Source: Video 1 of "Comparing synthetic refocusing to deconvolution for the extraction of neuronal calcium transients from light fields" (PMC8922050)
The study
The authors image neurons in acute mouse brain slices by light-field microscopy, in which a microlens array lets one camera frame be reconstructed at several depths, and compare two reconstruction algorithms.

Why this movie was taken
It appears to belong to the single-cell trials. One cortical neuron is filled through a patch pipette with CaSiR-1, a red-emitting calcium dye (brighter when calcium rises). In these trials the soma received 10 ms current pulses at 0.5 Hz, each set to evoke one action potential. Left panel, "Refocused": synthetic refocusing. Right panel, "Deconvolved": Richardson-Lucy 3D deconvolution, probably three iterations. Both should come from the same raw recording. The grey level is probably relative fluorescence change (ΔF/F), but this is not stated. Trials were recorded at 20 frames/s; no clock is printed and playback speed is unknown. Scale bar length not given.

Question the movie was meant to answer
Does the fluorescence signal change over time, where, and how do signal and background compare between the two reconstructions?

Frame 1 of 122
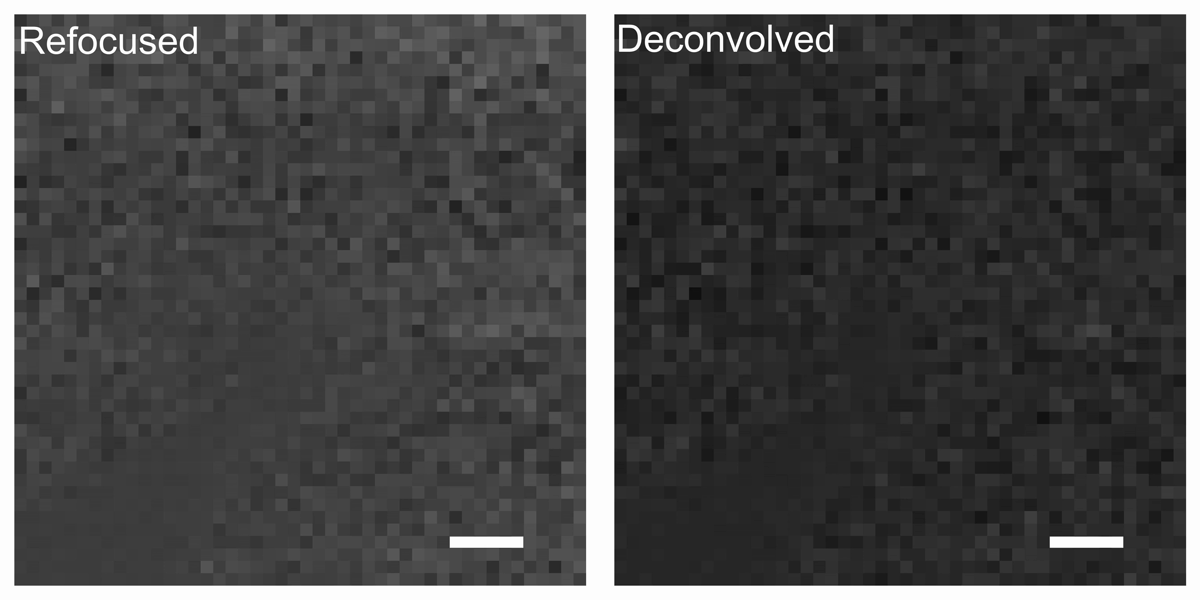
The system is a single cortical neuron in an acute mouse slice, probably filled through a patch pipette with the calcium dye CaSiR-1. At rest, pumps and exchangers hold cytosolic calcium near 100 nM in neurons generally. An action potential briefly opens voltage-gated channels, calcium enters within milliseconds, and the dye and native buffers bind it. Extrusion and uptake into stores then restore the baseline over hundreds of milliseconds, often longer because the added dye also buffers calcium. If this is a single-cell trial, brief current pulses to the soma will evoke one spike every 2 s, testing how well each reconstruction recovers the resulting transient.

For now the neuron appears to be at rest: neither reconstruction shows a cell-shaped rise in CaSiR-1 signal, though one frame cannot establish the baseline. The smooth zone that tapers into the field is the dye-loaded pipette, with the soma at its tip: a companion depth series of this same cell shows a dye cone ending on a compact, bright cell body. If the display is ΔF/F, abundant photons make the ratio steady there. The speckled surroundings would then be dimly labelled tissue, where photon noise dominates. The refocused background sits higher than the deconvolved one, but differing display scales could explain that.

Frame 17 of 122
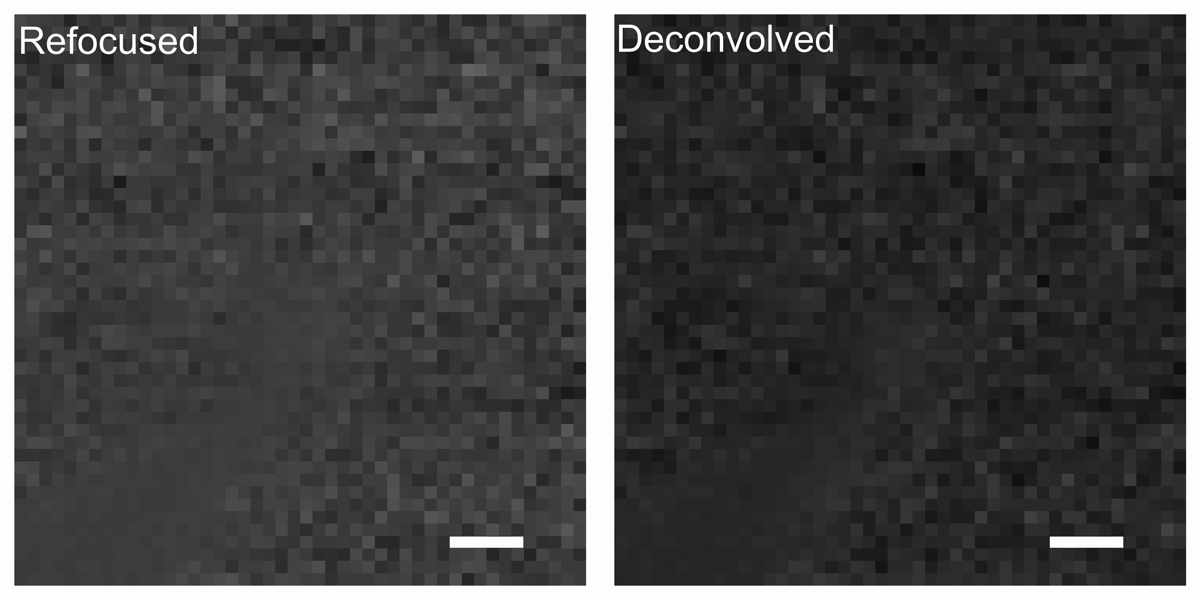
The neuron still appears to be at rest: no sustained, cell-shaped rise in CaSiR-1 signal appears in either reconstruction, so there is no sign of a spike-sized calcium load. If each movie frame is one camera frame at 20 frames/s, this stretch lasts about 0.8 s, which fits easily into the 2 s gap between current pulses. Calcium leak and extrusion are probably in balance, although a small or very local change could hide in the noise.

The smooth, tapering zone keeps its place while the surrounding speckle reshuffles from frame to frame. This supports the earlier reading that the zone is a fixed, dye-rich structure, and the speckle photon noise from dim tissue rather than activity in neighbouring cells. The faint lightening along the zone's tapering end in the deconvolved view is too close to the flicker to call a transient. This quiet stretch gives a baseline for judging any later response.

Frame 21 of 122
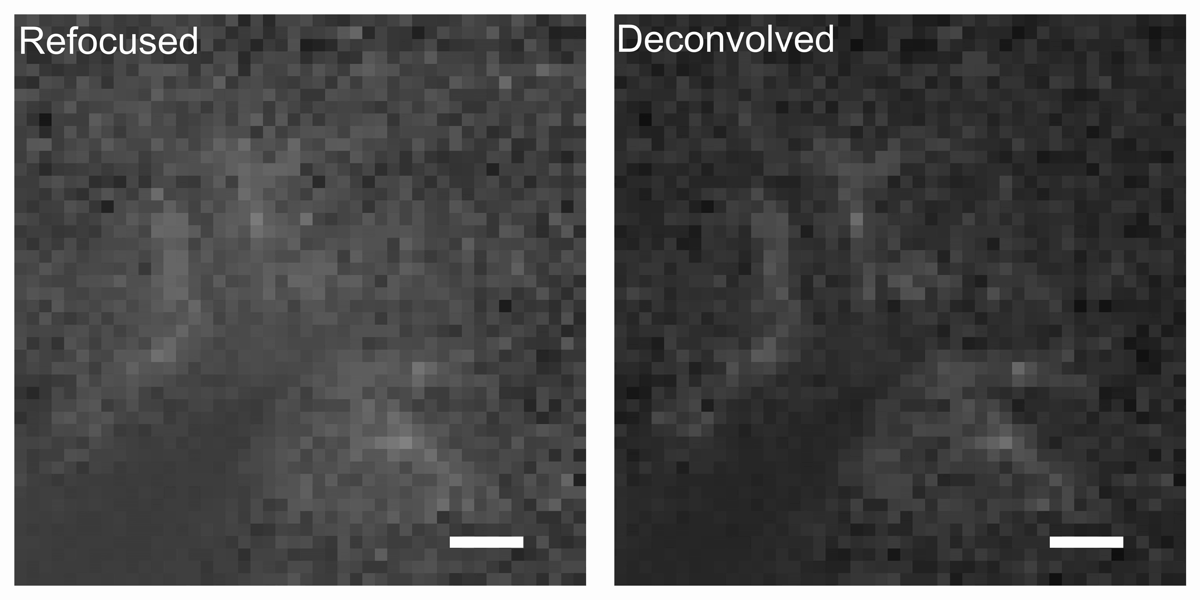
The neuron has probably fired, loading its dendrites with calcium. CaSiR-1 signal jumps from baseline within one frame in several processes, including a forked one, that converge on the soma at the pipette tip. Such simultaneous onset fits a back-propagating action potential opening calcium channels throughout the tree, rather than local synaptic input, though no voltage trace confirms a spike.

The dendritic signal keeps about 80% of its peak for one more frame, drops below half in the third and is now at roughly 30%. At one camera frame per movie frame, most of it clears in about 150 ms. Thin dendrites have much membrane per volume, so calcium rises steeply and pumps clear it quickly.

The pipette does not respond, but the soma at its tip does: its signal rises to about a quarter of the dendritic change in the refocused view, peaks one frame later and has lost only about a third. A large volume and dye-rich pipette light would both keep somatic ΔF/F small. Refocusing leaves a haze between branches, probably out-of-focus dendritic light, while deconvolution shows them against darker gaps.

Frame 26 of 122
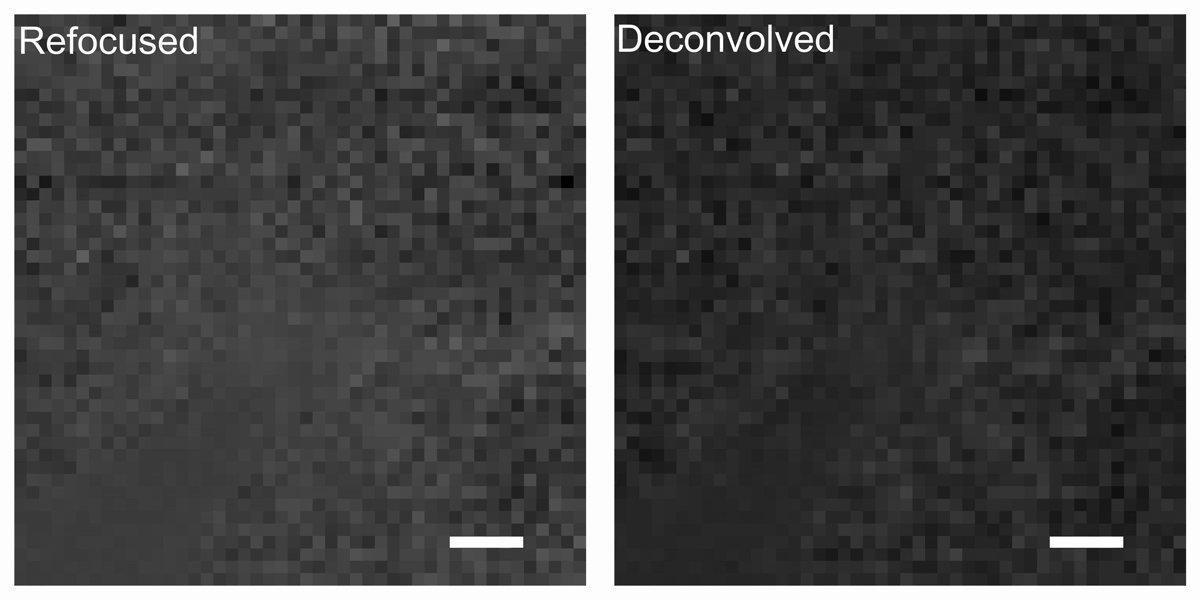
The neuron is finishing the fast part of its calcium recovery, and by now no branch stands out clearly from the flicker in the deconvolved view. The fall is gradual: the dendrites are still traceable at the start, at about a fifth of peak, and end below a tenth. If each movie frame is one camera frame, this stretch covers roughly 250 ms.

The processes dim together and in place, with no travelling front, as expected if pumps, exchangers and store uptake clear calcium locally along each branch. CaSiR-1 binding probably slows the return by buffering calcium.

The soma clears more slowly: the weak, smooth lightness at the pipette tip still holds about half its peak in the refocused view, with a smaller matching signal after deconvolution. A low surface-to-volume ratio would produce this lag. Blurred dendritic light adds to it, but cannot be the whole signal because the dendrites have already fallen further.

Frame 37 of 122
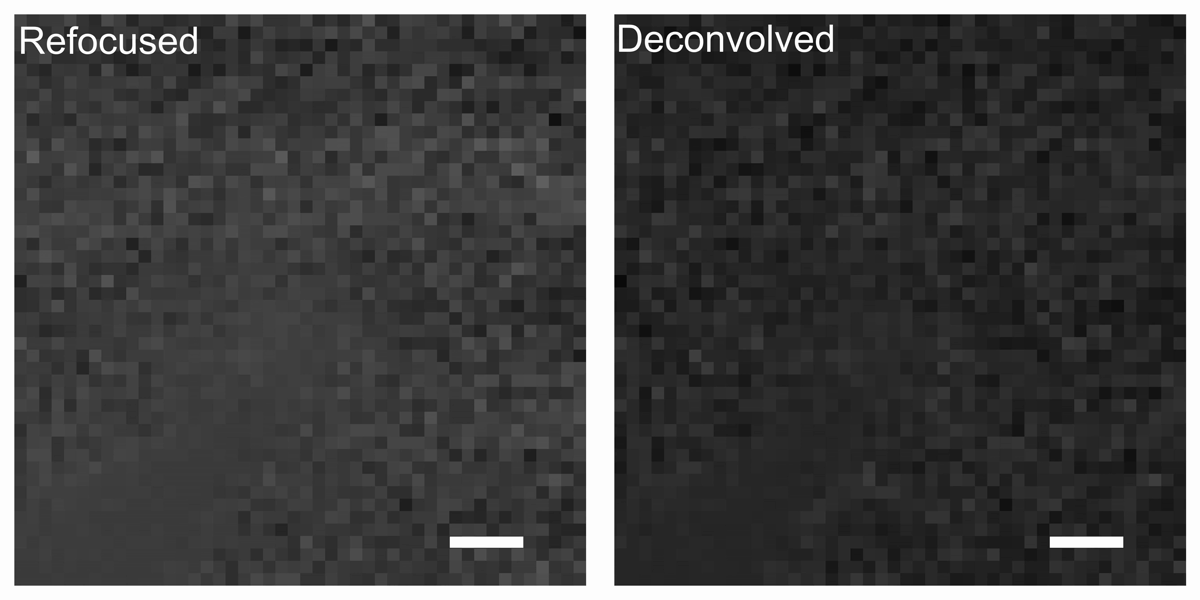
The neuron's dendrites are back at rest and it does not fire again: no branch rises above the flicker in either reconstruction. If each movie frame is one camera frame, this adds about 0.55 s of quiet, and roughly 0.95 s has passed since the transient began. Extrusion and store uptake have brought dendritic calcium close to its resting level, so a later spike should start there from nearly the same baseline. At 0.5 Hz and 20 frames/s, the next pulse would not be due until about 40 frames after the first response.

The soma is still recovering. The weak lightness at the pipette tip declines from about half to about a fifth of its peak in the refocused view, without reaching baseline. This steady fall, long after the dendrites have cleared, fits slow calcium extrusion from a large cell body better than a fixed baseline offset or dendritic blur. Diffuse patches elsewhere brighten and vanish without tracing the dendrites, so they give no evidence of calcium entry.

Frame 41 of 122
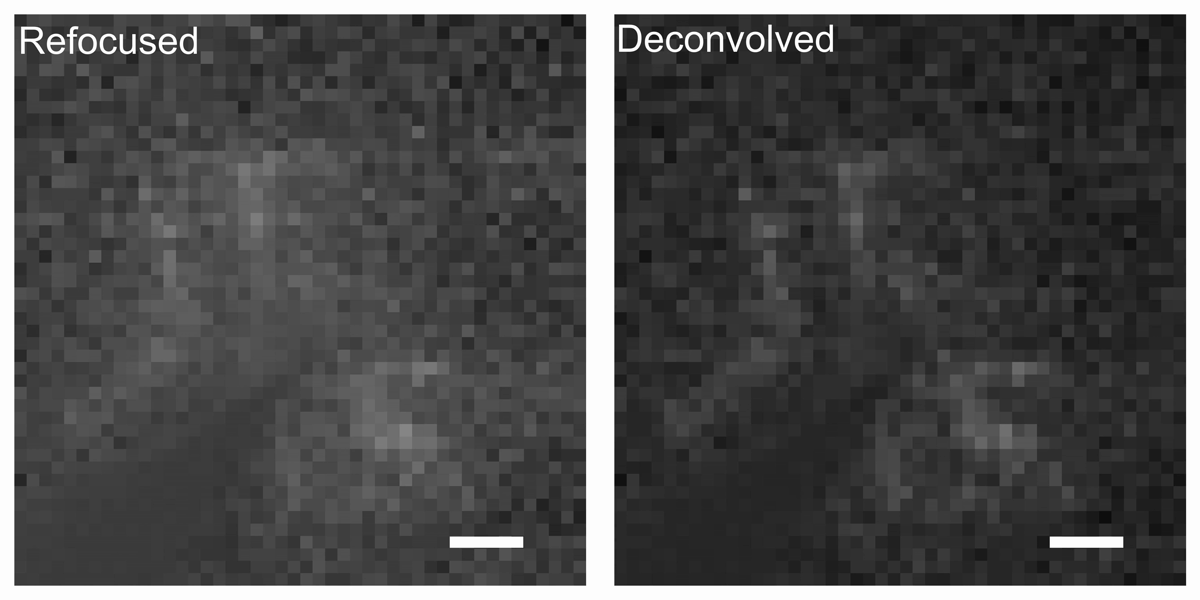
The neuron has probably fired again, and calcium has re-entered the same dendrites. From quiet, CaSiR-1 signal rises within one frame in the forked process, the left-hand branches and the cluster beyond the pipette tip. It stays strong for a second frame, falls steeply in the third and is now at about 30% of peak, with the branches still traceable. This repeat of the first response, with no travelling front, fits another back-propagating spike entering a tree that had nearly recovered.

The responses are about 20 frames apart, so I was wrong to expect 40. If pulses come at 0.5 Hz, each movie frame is about 100 ms and my earlier durations should be doubled, putting most of the clearance at roughly 300 ms; otherwise the stimulus rate differs.

The soma responds too, again weakly and peaking one frame after the dendrites, and from a baseline not yet fully recovered, so it carries some calcium over. The pipette stays flat. The refocused haze rises and falls with the branches, as expected for out-of-focus dendritic light.

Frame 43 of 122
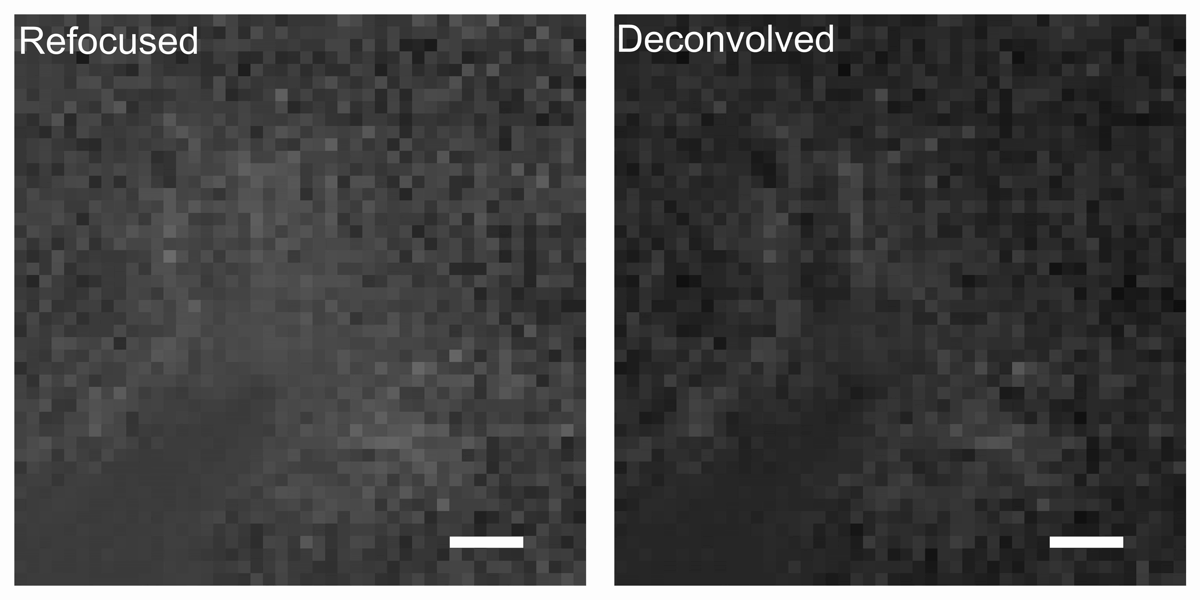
The neuron is clearing its second calcium load, and the dendrites dim without any new rise, so there is no sign of a second spike close behind the first. In the deconvolved view, the forked process, left-hand branches and cluster beyond the pipette tip become patchy, then fade close to the flicker, at about 15% of peak. The steep fall has given way to a slower tail, much like the first response. Pumps, exchangers and store uptake probably work more slowly as free calcium falls, while CaSiR-1 and native buffers keep releasing bound calcium. At about 100 ms per movie frame, this stretch covers roughly 200 ms.

The soma at the pipette tip outlasts the dendrites: it still holds about two-thirds of its peak in the refocused view, and a smaller raised signal lies there in the deconvolved view. Slow somatic clearance therefore explains it better than a baseline offset, although blurred dendritic light probably contributes.

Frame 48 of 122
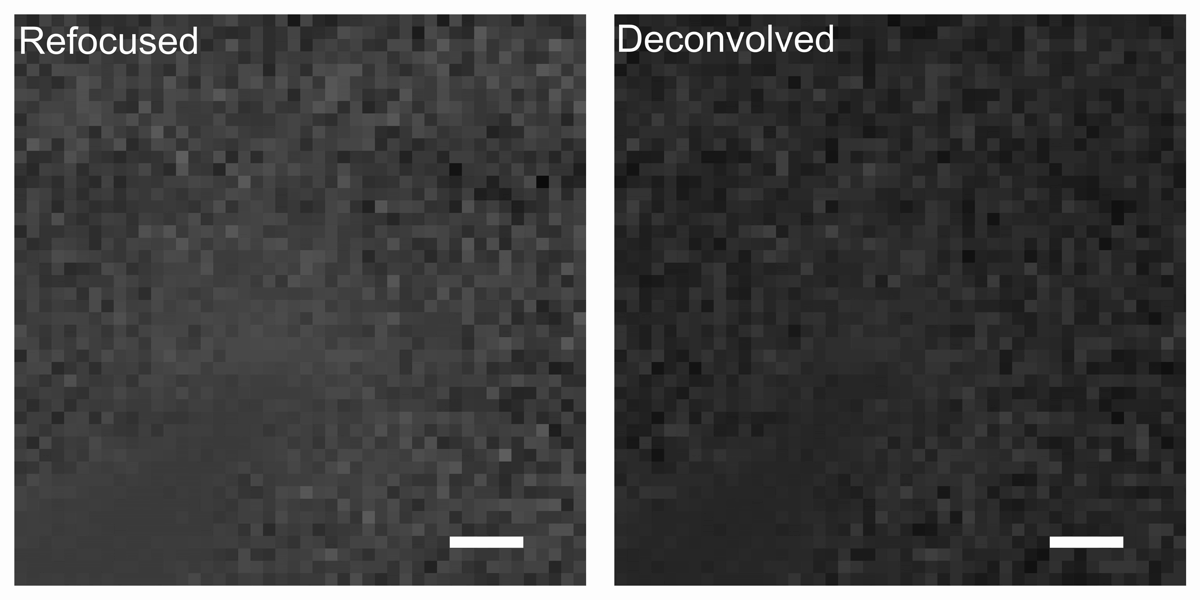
The neuron is completing its second dendritic recovery. In the deconvolved view, the forked process and left-hand branches sink into the flicker within one or two frames, while the cluster beyond the pipette tip stays traceable slightly longer. The cluster starts brighter but loses the same fraction of its signal, so this lag need not mean slower extrusion there. By the end, no branch stands out. At about 100 ms per movie frame, the visible dendritic response lasted roughly 0.7–0.8 s, well within the proposed 2 s gap.

The soma is only about halfway back. The smooth lightness at the pipette tip outlasts the branches in both views and declines gradually, as expected for a large, dye-rich cell body with a low surface-to-volume ratio. The same lag after two responses makes a simple baseline offset less likely.

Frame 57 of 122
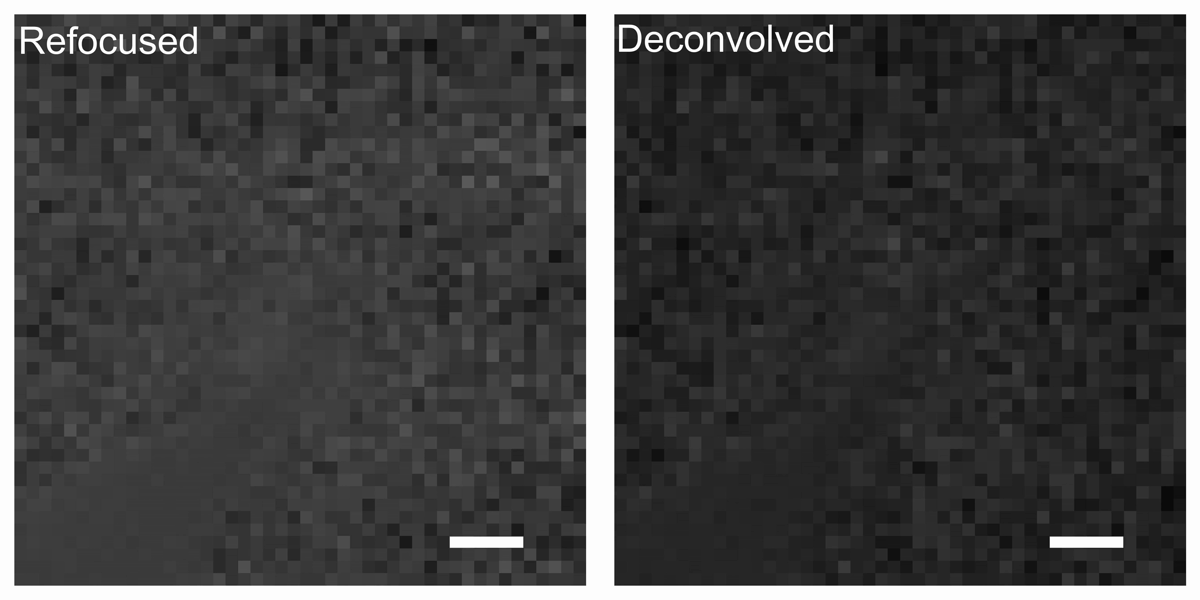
The neuron's dendrites are resting between responses, with no sign of further calcium entry: none of those that responded twice rises above the flicker in either reconstruction. If each movie frame is about 100 ms, this adds roughly 0.9 s of quiet. Pumps, exchangers and stores have probably brought dendritic calcium back near its resting level, with leak and extrusion again in balance. Two responses 20 frames apart predict a third at frame 58, so silence until then fits spikes driven by the current pulses rather than spontaneous firing.

The soma continues its slow recovery: the lightness at the pipette tip fades to about a quarter of its peak in the refocused view. The pipette margins also lighten and darken irregularly, so slight movement may distort the edge of this signal, but it does not account for the smooth decline over the cell body.

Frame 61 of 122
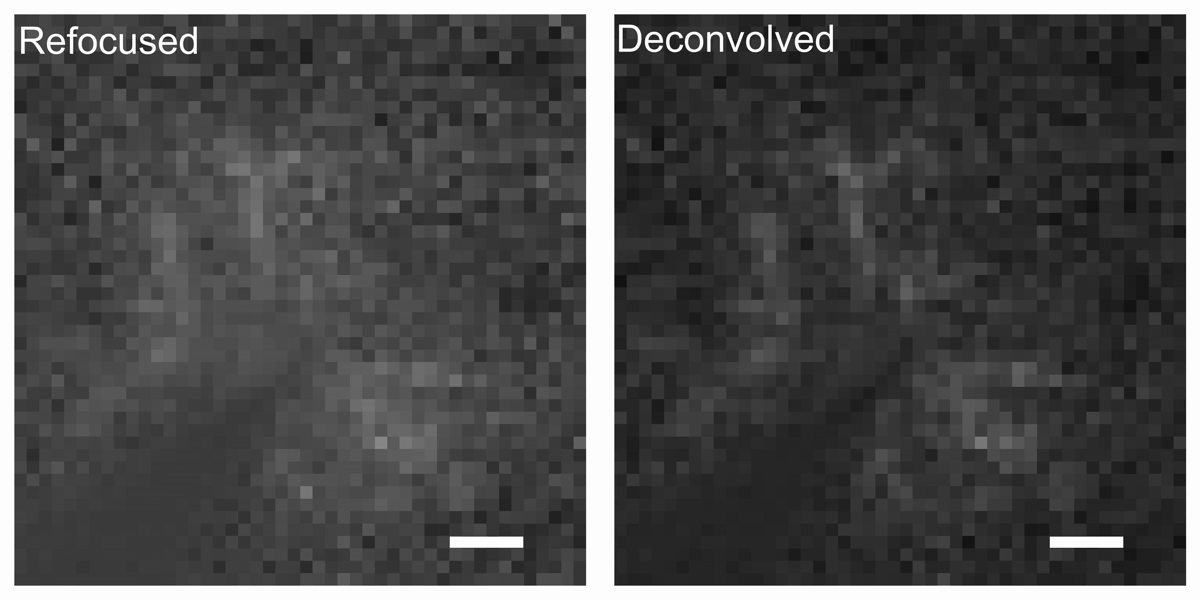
The neuron has probably fired a third time, reloading its dendrites with calcium and then clearing most of it. CaSiR-1 signal rises from quiet within one frame in all the processes radiating from the soma at the pipette tip, keeps about 80% of peak for a second frame, falls below half in the third and is now near 30%. All three onsets are 20 frames apart, as expected for pulse-driven spikes. The equal size and course of the responses show that little calcium carries over in the dendrites.

Clearance differs modestly among branches: the thin outer parts of the right-hand branches keep about 70% of their signal in the second frame, against 80–90% in the fork. A high surface-to-volume ratio could speed their extrusion, though their smaller, noisier signal is harder to judge.

The soma rises again from a level still above rest, and more weakly and later than the dendrites. It therefore does carry calcium from one spike to the next, while the pipette stays flat.

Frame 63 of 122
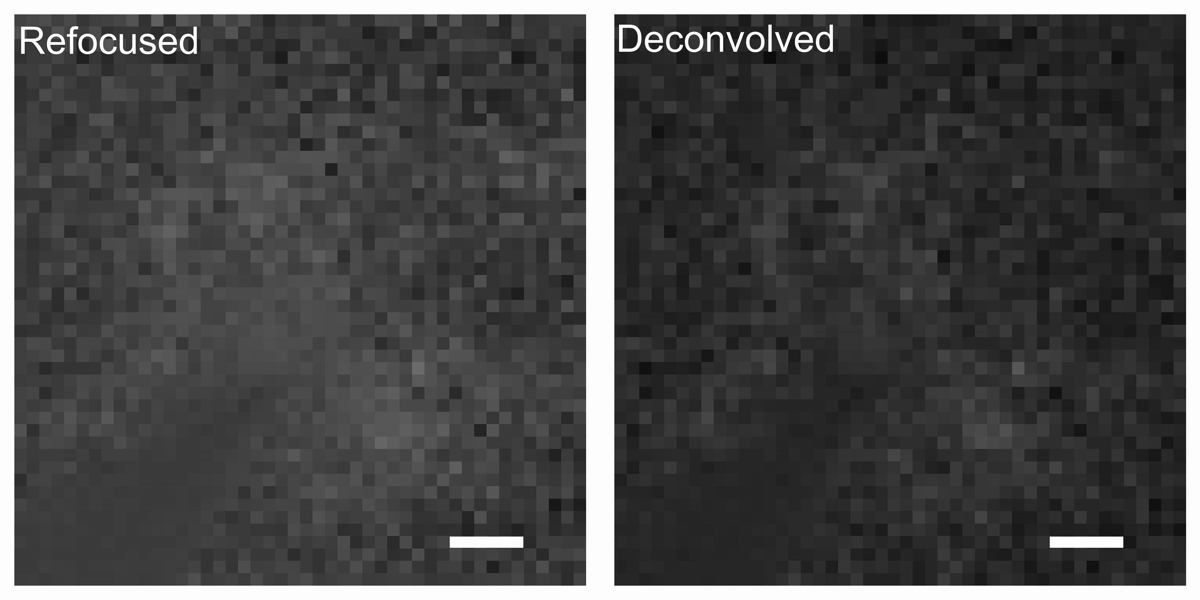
The neuron is clearing its third calcium load, and every responding dendrite dims where it lies. In the deconvolved view, the forked process and left-hand branch become broken and dim, and by the end they barely exceed the flicker, while the brighter cluster beyond the pipette tip keeps a faint signal. At about 100 ms per movie frame this takes roughly 200 ms, much as after the second response, so extrusion and store uptake show no sign of slowing with repeated spikes.

As the branches fade, the soma at the pipette tip stands out as a smooth lightness, clear in the refocused view and weaker in the deconvolved one. It still holds about two-thirds of its peak while the dendrites are near 15%. Its return after each response supports slow clearance from a large, dye-rich cell body rather than random drift.

